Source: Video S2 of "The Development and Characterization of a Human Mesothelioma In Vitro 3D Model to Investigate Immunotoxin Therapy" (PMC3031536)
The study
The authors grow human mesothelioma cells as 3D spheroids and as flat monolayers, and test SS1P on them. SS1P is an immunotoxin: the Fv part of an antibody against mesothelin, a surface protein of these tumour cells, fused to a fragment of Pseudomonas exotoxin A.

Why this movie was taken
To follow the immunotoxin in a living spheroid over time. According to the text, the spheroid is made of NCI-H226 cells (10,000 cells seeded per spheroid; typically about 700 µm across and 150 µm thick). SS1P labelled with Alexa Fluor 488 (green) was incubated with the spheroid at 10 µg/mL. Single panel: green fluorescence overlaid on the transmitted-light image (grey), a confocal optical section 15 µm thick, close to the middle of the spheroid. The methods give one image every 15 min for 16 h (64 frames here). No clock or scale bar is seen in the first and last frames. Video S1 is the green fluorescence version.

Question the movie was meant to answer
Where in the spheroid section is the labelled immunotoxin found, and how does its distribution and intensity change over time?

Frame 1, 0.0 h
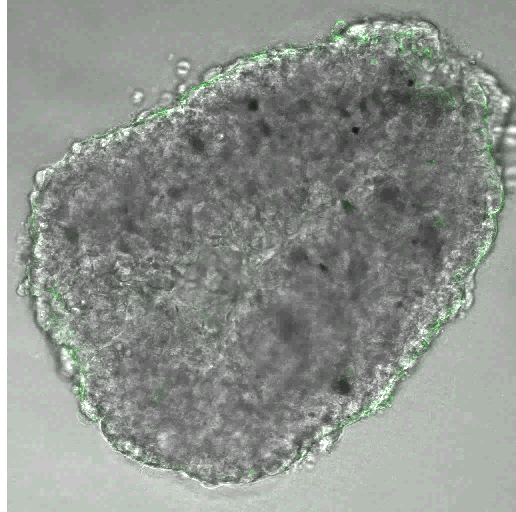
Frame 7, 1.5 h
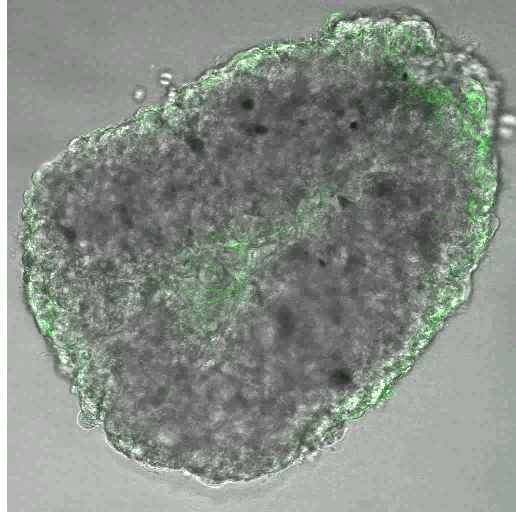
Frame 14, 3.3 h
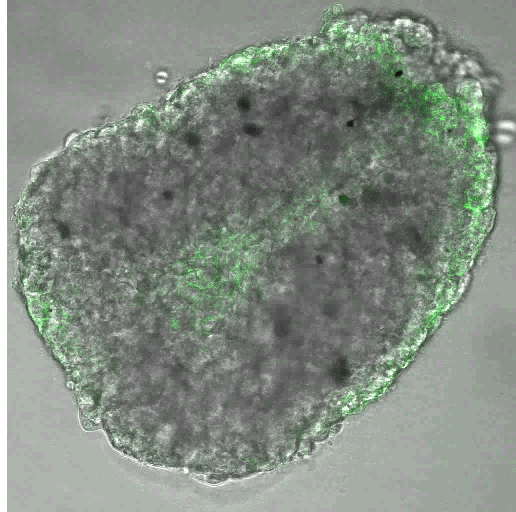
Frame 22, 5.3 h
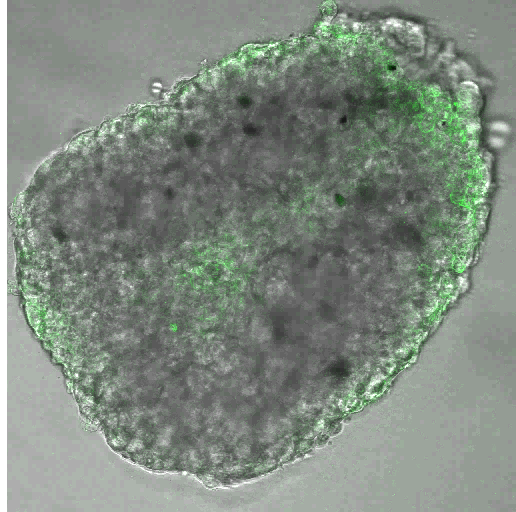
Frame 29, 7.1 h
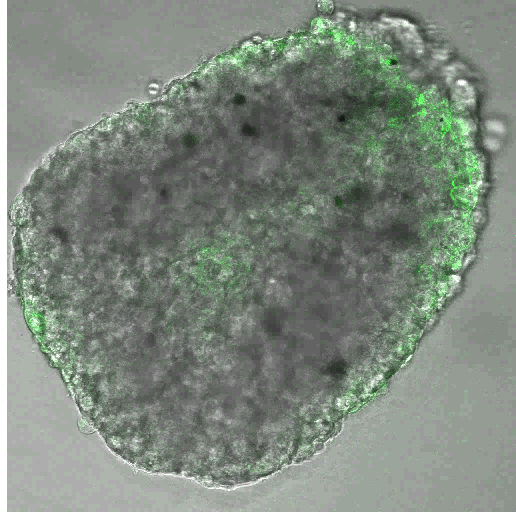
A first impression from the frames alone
Drug's interior route follows a band of paler tissue that is present before loading: possible seam or dimple. Seen: at 0.0 h, before much SS1P has entered, the centre and a band running toward the bulge-side flank already look paler and coarser in transmitted light than the dense domains on both sides. From 0.3 h SS1P fills this area and by 1.3-1.5 h it outlines a mesh and arm there, while the dark domains stay nearly unlabelled to the end. Inference: a pre-existing structure sets the route. It could be a seam where two aggregates fused, a thin dimple in the disc, or a loosely packed or matrix-poor tract open to the upper or lower surface. If so, spheroid architecture, more than distance from the rim, decides which inner cells meet the drug. The competing reading is optical: thinner tissue scatters less, so label is easier to see there. Not all pale tissue is equally labelled (the area toward the opposite rim is weaker), which argues against a purely optical cause.

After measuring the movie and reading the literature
Drug lights a spheroid's central pocket early
In the one filmed tumour spheroid, labelled drug is already in a central pocket at the first frame, separated in this plane from the labelled edge by a much dimmer gap, so it probably came in from above or below, although no test of depth was made.

What is missing comes first: one spheroid, one plane, no z-stack, no inert tracer. Cause is therefore untested.

The observation holds in its main part. In the green-only movie of the same spheroid the edge is labelled in frame 1, most of the interior is black, and a faint central pocket with arms is present. It reads 7.3, dark domains 0.56; by 0.8 h, 30.6 and 1.2. Its half-maximum outline stays nearly constant to frame 13, so this is not a front moving in from the edge.

The proposed route is less secure. The pocket was paler and coarser before loading, also after illumination correction. Fine texture predicts label (rho 0.65) better than brightness (0.37), and both correlate with time to half-maximum (-0.62, -0.52), which favours the first reader. But paleness is not sufficient: dark-domain pixels at least as pale and coarse as the pocket read 4.1 at frame 4, while pocket pixels as dark as those domains read 27.2. The arm does not reach the flank early; a dim gap remains through frame 9. The upper dark domain later gains label, 0.4 to 19.8, though the lower domains reach only about 10 and the medium also rises.

I favour geometry: a dip, fold or cleft bringing a drug-bathed surface within about a cell of the section. The added kinetic test supports this. The pocket reaches half its early maximum at frame 4, between tissue 3-10 pixels (frame 3) and 10-20 pixels (frame 7) inside the labelled edge, although it lies about 160 pixels from that edge. The same test rejects the simpler version in which bare surface or medium fills the pocket: the rim starts at 0.78 of maximum, the pocket at 0.12, and its first-frame signal is more structured than medium. Nor is the gap to the rim empty (2.3 against 0.6), so slight in-plane leakage remains possible. A seam opening out of plane would look the same. Scattering, known to give false dark centres, may exaggerate the contrast.

The paper prints the pocket in Figure 4A but writes that label was confined to the surface at 0 h and never reached the centre. What remains as new is modest: in this spheroid, distance to the visible edge did not predict which cells met drug early. That access depends on tissue structure is established.

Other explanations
1. Internal loose tract, or seam between fused aggregates (18%). For: elongated shape; fine texture predicts label also outside the pocket (0.59 at frame 6; -0.54 with time to half-max). Against: matched pale and coarse pixels elsewhere read 4.1 vs 30.6 at frame 4; label along the whole arm at frame 1 with a dim gap to the flank. A seam opening out of plane is indistinguishable from a cleft.

2. Optical masking: label present elsewhere but hidden by scattering (15%). For: known for confocal spheroid imaging (PMC6646385); label is seen earlier where tissue is paler and sharper; zero-clipped display exaggerates darkness. Against: matched pixels differ about sevenfold; pocket pixels as dark as dark domains still read 27.2; the upper domain gains label 0.4 to 19.8 while transmitted light falls 105 to 80, with haze not excluded. Masking can coexist with a dip.

3. Closed lumen, dead core or autofluorescence (7%). For: dark specks fluoresce from frame 1. Against: pocket rises sevenfold, with outlines on separate cells.

4. Other, including weak in-plane leakage (5%).

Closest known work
NEAREST: PMC3031536 (source, opened): same data; Fig 4A shows the central signal, the text denies it. Left as new: the numbers, the dim gap, and the kinetics resembling tissue just under the edge.
PMC6646385 (opened): confocal dark centre in spheroids that histology proves stained. Same caution; different dye, no early bright pocket in passages read.
PMC5406658 (opened): labelled HER2 immunotoxin reaches 80-100 um at 2 h in SKBR-3 spheroids. Same class of drug and assay; one time point, no pocket described.
PMC3407510 (opened): looser packing gives better drug penetration in multilayers and xenografts. Same principle as the loose-tract rival; no within-spheroid map.
PMC4208831 (abstract opening only): immunotoxin delivery model with antigen shedding.
Searches on dimples, seams and internal routes showed no report of early central label through a dip; abstract-level search, so not proof of absence.

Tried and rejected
- First mask failed and the script crashed; convex hull used.
- Uneven lamp light as the cause of the pale band: rejected, difference survives correction.
- Early in-plane entry from the bulge flank: not supported through frame 9; path test gives a dim but non-zero gap.
- Pocket growth: fixed-threshold area grows 3,226 to 30,804 px but half-max area is stable to frame 13.
- My own stronger claim that medium itself, or bare outer surface, lies in the pocket: weakened by kinetics and pixel correlation, and narrowed.
- My own claim that pale tissue does not predict drug: too strong, since time to half-max does correlate; narrowed to 'not sufficient'.
- Arrival by distance from pocket: earlier beside it, but blur confounds.
- Duplicate or spliced frames: none seen.

